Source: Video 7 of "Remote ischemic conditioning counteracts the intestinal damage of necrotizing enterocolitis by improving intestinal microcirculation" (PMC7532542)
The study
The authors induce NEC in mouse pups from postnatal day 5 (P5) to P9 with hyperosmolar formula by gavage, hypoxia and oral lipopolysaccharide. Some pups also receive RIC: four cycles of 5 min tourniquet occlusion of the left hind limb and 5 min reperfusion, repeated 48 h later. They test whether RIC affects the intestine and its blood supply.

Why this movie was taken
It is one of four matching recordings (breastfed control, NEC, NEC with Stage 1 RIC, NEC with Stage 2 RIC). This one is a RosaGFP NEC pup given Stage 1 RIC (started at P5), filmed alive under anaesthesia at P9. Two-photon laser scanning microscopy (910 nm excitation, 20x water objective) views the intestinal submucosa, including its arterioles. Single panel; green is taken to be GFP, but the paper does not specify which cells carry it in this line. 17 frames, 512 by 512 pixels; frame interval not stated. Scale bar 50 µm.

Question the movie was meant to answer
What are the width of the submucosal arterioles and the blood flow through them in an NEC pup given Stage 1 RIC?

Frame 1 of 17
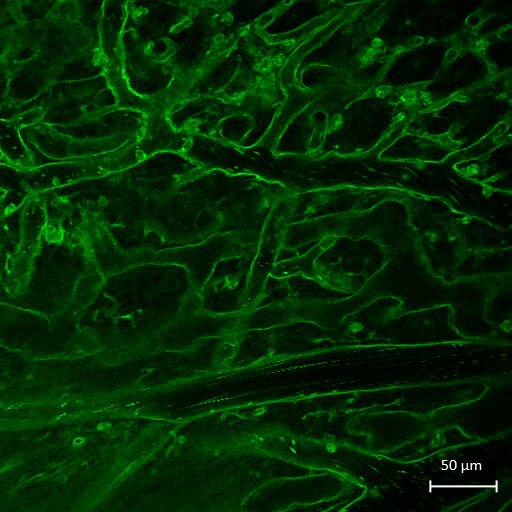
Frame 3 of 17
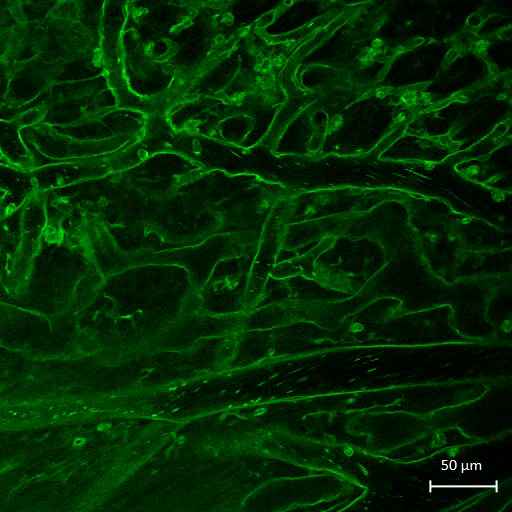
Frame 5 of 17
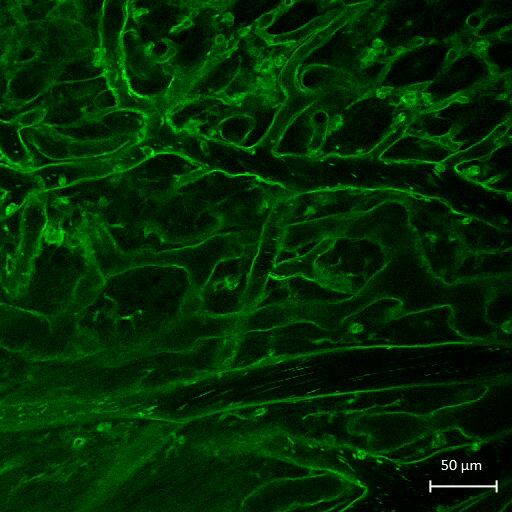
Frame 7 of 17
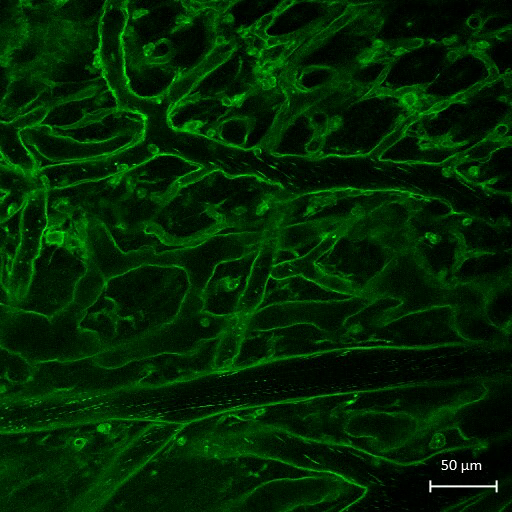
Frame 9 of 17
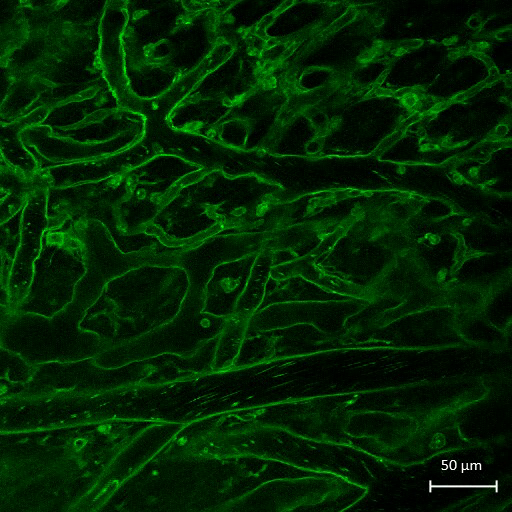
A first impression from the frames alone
Blood speed cycles at nearly constant calibre, with a beat of about 3.2 frames. Seen: well-spaced dashed trains (fast flow) recur in frames 1, 4, 7, 11, 14 and 17, with short steep streaks between them. The gaps are 3, 3, 4, 3 and 3 frames, averaging 3.2, while the lumen stays about 31-34 µm wide. The neighbouring branched venule varies much less. Inference: a regular driver such as heartbeat or breathing is sampled by a slower scan, so the apparent period may be an alias. A single-frame flow measurement could therefore be wrong by several fold and could create or hide a group difference. Upstream vasomotion outside the field is a less likely alternative.

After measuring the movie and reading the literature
Gut arteriole flow beats; its driver stays unproven
In one movie of a live newborn mouse's gut, blood speed in one small artery rises and falls about five-fold in a regular pattern every 3.4 images, probably a heartbeat or breathing rhythm seen through slow imaging, but the movie cannot settle which.

The driver of this rhythm is not proven, and the test I first relied on did not hold up when tightened.

What is seen is firm but narrow: one arteriole, one pup, one movie. Green cells leave streaks because they move while the laser scans, and the sideways step per scan line gives their horizontal speed. Over 17 frames that step swings 5.7-fold, peaking in frames 1, 4, 7, 11, 14 and 17, all six as the first reader said. The best period is about 3.4 frames, and shuffled frame orders match it in under 0.5% of trials. Calibre stays at 30-33 um; focus steps fall at other frames. The nearby venule shows no such sawtooth, though its speeds are near the method's floor.

Is the true rhythm faster than the frames? Each row is a later moment, so the movie can partly test this. Frame 10 speeds up about three-fold within some 30 rows, 6% of a frame. The side branch, scanned later and left out of the fit, matches a rhythm of 1.3 cycles per frame better than 0.3, but with only 19 cell images. Against this, the unbranched trunk alone does not separate 1.3 from 0.3: 1.3 did better in only 7-8 of 17 frames, bootstraps ran from 39% to 72%, and the slope test gave p=0.06, or 0.13 after allowing for focus. My stronger earlier result mixed in left-trunk rows and a focus effect in frames 1-6. Undersampling is likely, not shown.

Heart or breath? Row spacing indicates bidirectional scanning; with the stated dwell a frame lasts about 0.33-0.39 s (inference), so 1.3 cycles is about 200-235 per minute. That overlaps published breathing of anaesthetised pups (230) and is far below their heart rate (535). The sharp rise and large amplitude still favour a slowed heart, at about 60%; breathing is near 30%.

Heartbeat and breathing are both known to modulate flow in two-photon recordings of brain vessels, so this is a new case of a known kind. The source text, Figs 4 and 6, and supplementary legends do not report it. Its plotted velocities near 100 um/s are about fifty-fold below the roughly 5 mm/s implied here, if the stated dwell applies. Single-instant readings could be several-fold off; line scans over many beats would average this out. The beat was found in 0 of 3 other TPLSM movies, where the test was weak, so any effect on the group comparison is unknown.

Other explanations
Respiration, aliased or not: about 30%. For: 1.3 cycles/frame overlaps published pup breathing; 0.3 cycles/frame would be about 46-54/min, possible under deep anaesthesia; 0.5-2 Hz respiratory modulation is published. Against: five-fold amplitude and a 20-25 ms upstroke in frame 10 are more like systole (inference).
A rhythm truly near 0.3 cycles/frame, from any driver (slow breathing, very slow heart, vasomotion): about 25%, overlapping the line above. For: trunk fit as good as 1.3. Against: frame 10 and the side branch. Upstream vasomotion alone: about 5%; regular sawtooth with a sharp rise is unlike it.
Scan, display or focus artefact: about 3%. The same rows and vessel change several-fold while focus steps fall elsewhere; bidirectional scanning leaves even-lag shifts unaffected.
Random sampling of cells or radial positions: about 2%. Against: p=0.002-0.004.

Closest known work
Nearest: PMC3383695 (opened), line-scanning PIV by TPLSM in mouse brain: heartbeat-driven speed changes in all vessels and slower 0.5-2 Hz respiratory modulation. Same phenomenon; differs in organ and in fast line scans. It cites Santisakultarm 2012 (not opened). Left as new: only the case, a pup's intestinal submucosal arteriole, seen in ordinary frame scans.
PMC6918740 (opened): the group's earlier two-photon study of pup submucosal arterioles; passages read give no pulsation.
PMC3643944 (opened): pup heart and breathing rates.
PMC4332216 (opened): neonatal pial line scans of 50-150 s; other organ.
PMC6610068 (abstract only): scan-speed bias in line scans.

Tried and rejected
- Within-frame slope test as proof of undersampling: weakened once left-trunk rows and the focus confound were removed (a check against).
- 2.3 cycles/frame: now disfavoured (1.3 better in over 99% of bootstraps; 0.3 better than it in 84-96%), and no branch support by height or aspect (rho 0.01, 0.07). 3.3 fits worse still. Reverse alias 0.7: worse in the trunk, wrong sign in the branch.
- Branch and left-trunk line-shift speeds: locked onto walls. Branch cell shape used instead; only 19 components, none in frame 8.
- Unidirectional timing: mean score 0.85 against 1.10 bidirectional and 0.57 reversed parity. The same test was uninformative in Videos 5, 6 and 8.
- A check failed on a syntax error.

